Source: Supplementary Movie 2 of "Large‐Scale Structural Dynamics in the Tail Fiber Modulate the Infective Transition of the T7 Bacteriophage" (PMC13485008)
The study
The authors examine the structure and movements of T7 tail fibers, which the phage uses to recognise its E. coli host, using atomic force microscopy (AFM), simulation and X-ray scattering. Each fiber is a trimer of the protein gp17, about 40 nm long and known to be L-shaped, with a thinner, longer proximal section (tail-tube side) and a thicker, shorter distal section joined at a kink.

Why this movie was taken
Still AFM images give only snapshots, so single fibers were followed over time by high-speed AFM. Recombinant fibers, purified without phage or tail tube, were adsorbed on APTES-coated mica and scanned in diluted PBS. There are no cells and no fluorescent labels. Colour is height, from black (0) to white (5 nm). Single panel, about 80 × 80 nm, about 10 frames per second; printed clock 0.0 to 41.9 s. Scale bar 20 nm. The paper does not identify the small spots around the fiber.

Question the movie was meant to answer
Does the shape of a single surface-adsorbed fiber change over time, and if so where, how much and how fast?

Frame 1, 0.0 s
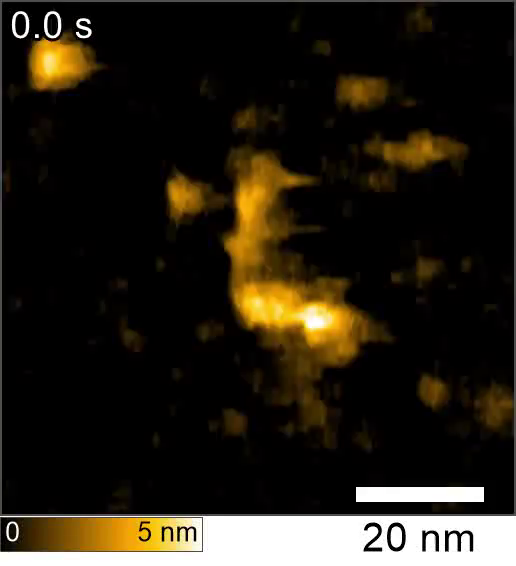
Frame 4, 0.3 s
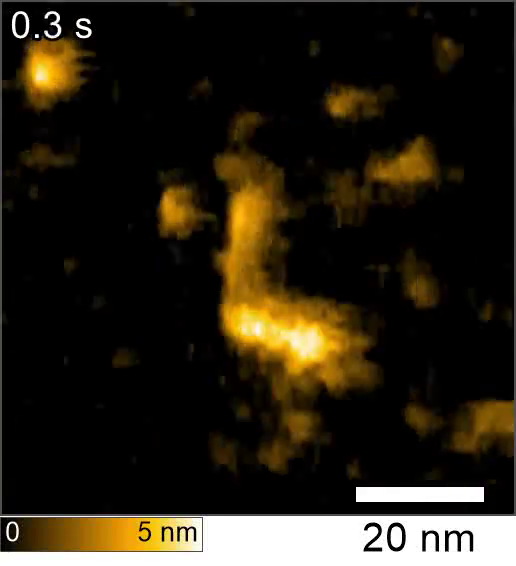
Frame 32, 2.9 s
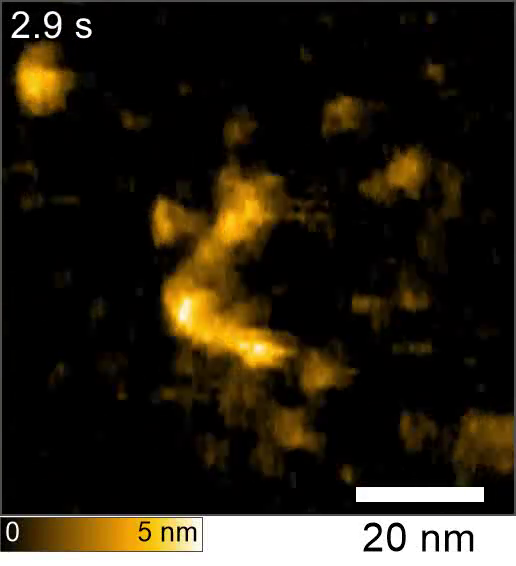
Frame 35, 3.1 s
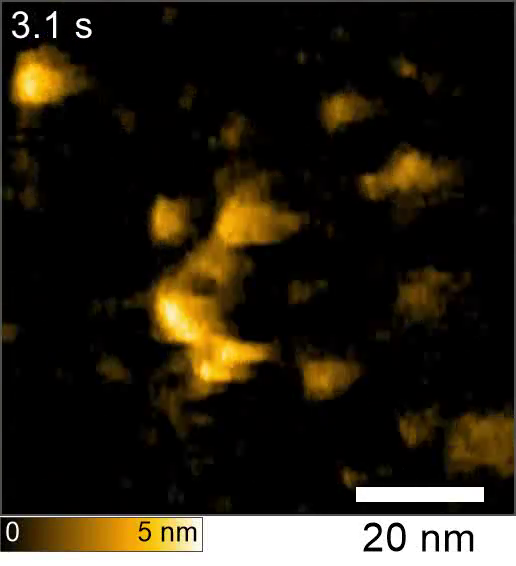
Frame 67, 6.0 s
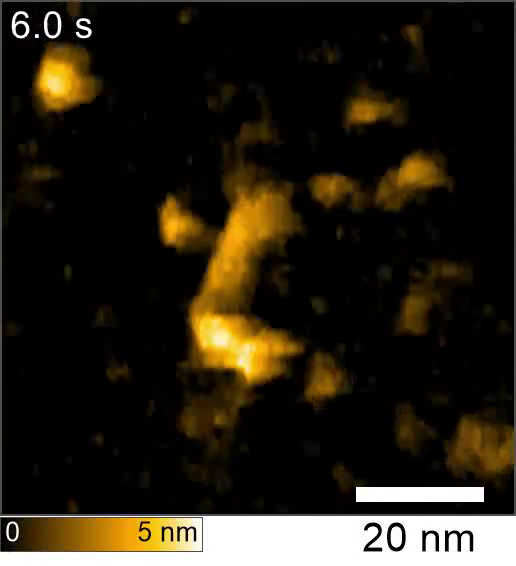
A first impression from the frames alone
The mobile spell of the hinge is bracketed by loss and regain of one tip contact. Seen: at 0.0-2.3 s the distal tip lies over the place, judged from the neighbouring adsorbates, where a separate spot is uncovered at 2.9 s. The fiber holds a steady L until then, flaps widely while the tip stands clear (about 3.1-5.9 s), and settles to about 95-110° once tip and spot touch again in most scans. The late wide opening at 41.6 s comes in the same scan as a release. This extends the earlier notes, because the initial hold may also have been a contact state. Inference: one weak, reversible contact near the receptor-binding end may be enough to quiet a soft hinge, a toy version of tip capture on a host. Cause and effect are open, since swinging away itself opens the gap.

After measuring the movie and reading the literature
Fiber's arm swing and tip release happen together
In one virus tail fiber, a single 30-degree swing of its upper arm carried the elbow about 10 nm away from a nearby spot just before the most mobile spell, so the movie cannot tell whether losing the spot, or the new arm position, freed the elbow.

What cannot be settled comes first. The movie holds one fiber and one long mobile spell, and in that spell a change of arm position and the loss of the spot come together. The check that the first reader asked for gave a mixed answer.

The pattern is real. The fiber holds a steady L for 2.7 s, flaps for about 3 s with the tip clear in 22 of 23 scans, and later sits joined to the spot in 96% of 175 scans; bend SD is 2.9, 13.9 and about 5 degrees. Contact during the first hold is inferred, because arm and spot are not resolved there. Settling with regained contact is not confirmed: the bend is 100 degrees at 6.02 s with the tip still clear, and contact is present in only 47% of 34 scans from 5.85 to 10.5 s.

The stills hid a larger event. At 2.83 s the proximal arm swings about 30 degrees. Its N-terminal end moves about 0.5 nm, while the hinge ends up about 10 nm away, out of the spot's reach. A fit-free edge measurement shows the same step. The bend narrows in that scan and passes 110 degrees only about 0.5 s later. This is one swing in one fiber.

Does contact quiet the hinge? At matched elbow position, tip-clear scans deviate more in the same scan (p=0.0004; 0.003 without the widest bends). That goes against my first reading. But opening the hinge itself lifts the tip off the spot, so this association is expected either way. Contact does not predict the next scan (p=0.25-0.28), and the correlation sits at zero lag. Two other fibers are quiet with no spot at the tip, so contact is not required.

Does arm position set mobility? Swung clear scans are more mobile than fully returned clear ones (SD 11.3, n=20; 4.4, n=7; p=0.014). Yet only 1 of 3 sustained swings was cleanly followed by more mobility, a related comparison depends on one frame, and a third fiber with a similar swung arm is quiet. Local surface hold is my preferred cause, at about even odds, and is inference.

The paper plots the angle trace, takes its example frames from inside the mobile spell, and suggests surface trapping. The passages read do not mention the spot or the swing. Laminin HS-AFM already links attachment strength to arm mobility.

What is left: one swing about the N-terminal end, which might relate to the simulated shoulder joint or be re-seating or probe pushing. Cause stays open.

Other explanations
1. Tip capture quiets the hinge (first reader), about 0.2. For: the same-scan association at matched elbow position; bends above 115 deg in 5 of 34 clear and 1 of 227 joined scans. Against: no next-scan effect (p=0.25-0.28), though moderate effects or ones faster than a scan (0.14 s) would be missed; bend back to 100 deg at 6.02 s with the tip clear; two quiet fibers without contact.

2. Losing tip contact let the whole proximal arm swing, about 0.1. For: both fall in one scan. Against: first-spell contact is inferred, order within the scan is unresolved, and the 5.84 s return happened with the tip clear.

3. Probe dragging triggered the swing, about 0.3 (compatible with the best explanation). For: streaks on the distal arm in mobile scans. Against: head and landmarks stay put. Force was not varied; untested.

4. Part of the later 'contact' is probe broadening, about 0.6. The modelled arm end stays 6.5-7.3 nm from the spot centre after 10.5 s, and the left spot also seems joined to the proximal arm in 24% of 51 scans at 27-34 s.

5. Drift or splice explains the 2.83 s swing, below 0.05: registration, landmarks and the fit-free edge rule against it.

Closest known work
Nearest, opened: PMC13485008 (source). Same movie, angle trace and the idea of surface trapping. Left as new: the 1 measured swing about the N-terminal end, its coincidence with the release, and the contact and next-scan tests.

PMC10888245 (laminin HS-AFM, passages opened): hinge with small fluctuations and sudden large changes; weak attachment gave excessive arm flexibility, and overly strong attachment is said to possibly reduce it. Differs: another protein, compared between conditions rather than within one molecule.

PMC9569847 (T7 on E. coli, passages opened): reversible binding and surface exploration by whole phage, rolling favoured; no single-fiber hinge.

Abstract openings only, not opened: PMC9776203 (probe contact does not alter IDP dynamics), PMC6957217 (T4 long tail fiber receptor module).

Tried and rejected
My first reading, that contact makes no difference at matched posture, was too strong and is withdrawn: the stratified same-scan test came out against it. With a fit-free elbow position and bins from a check, clear scans had SD 10.2 against 5.4 (p=0.050), 13.7 against 4.6 (p=0.068) and 5.9 against 4.4 (p=0.26). With non-overlapping bins in a check, per-bin Levene tests were not significant (p=0.24, 0.10, 0.26). Contact leading to a wide bend in the next scan: 6 of 222, against 2 of 29 when clear, Fisher p=0.23. The 0.7 nm threshold left only 1 clear scan at the main posture. A first landmark tracking was discarded because of a wrong height conversion (redone). The power figures of a check (0.88-0.95) hold only for an effect as large as the mobile spell.

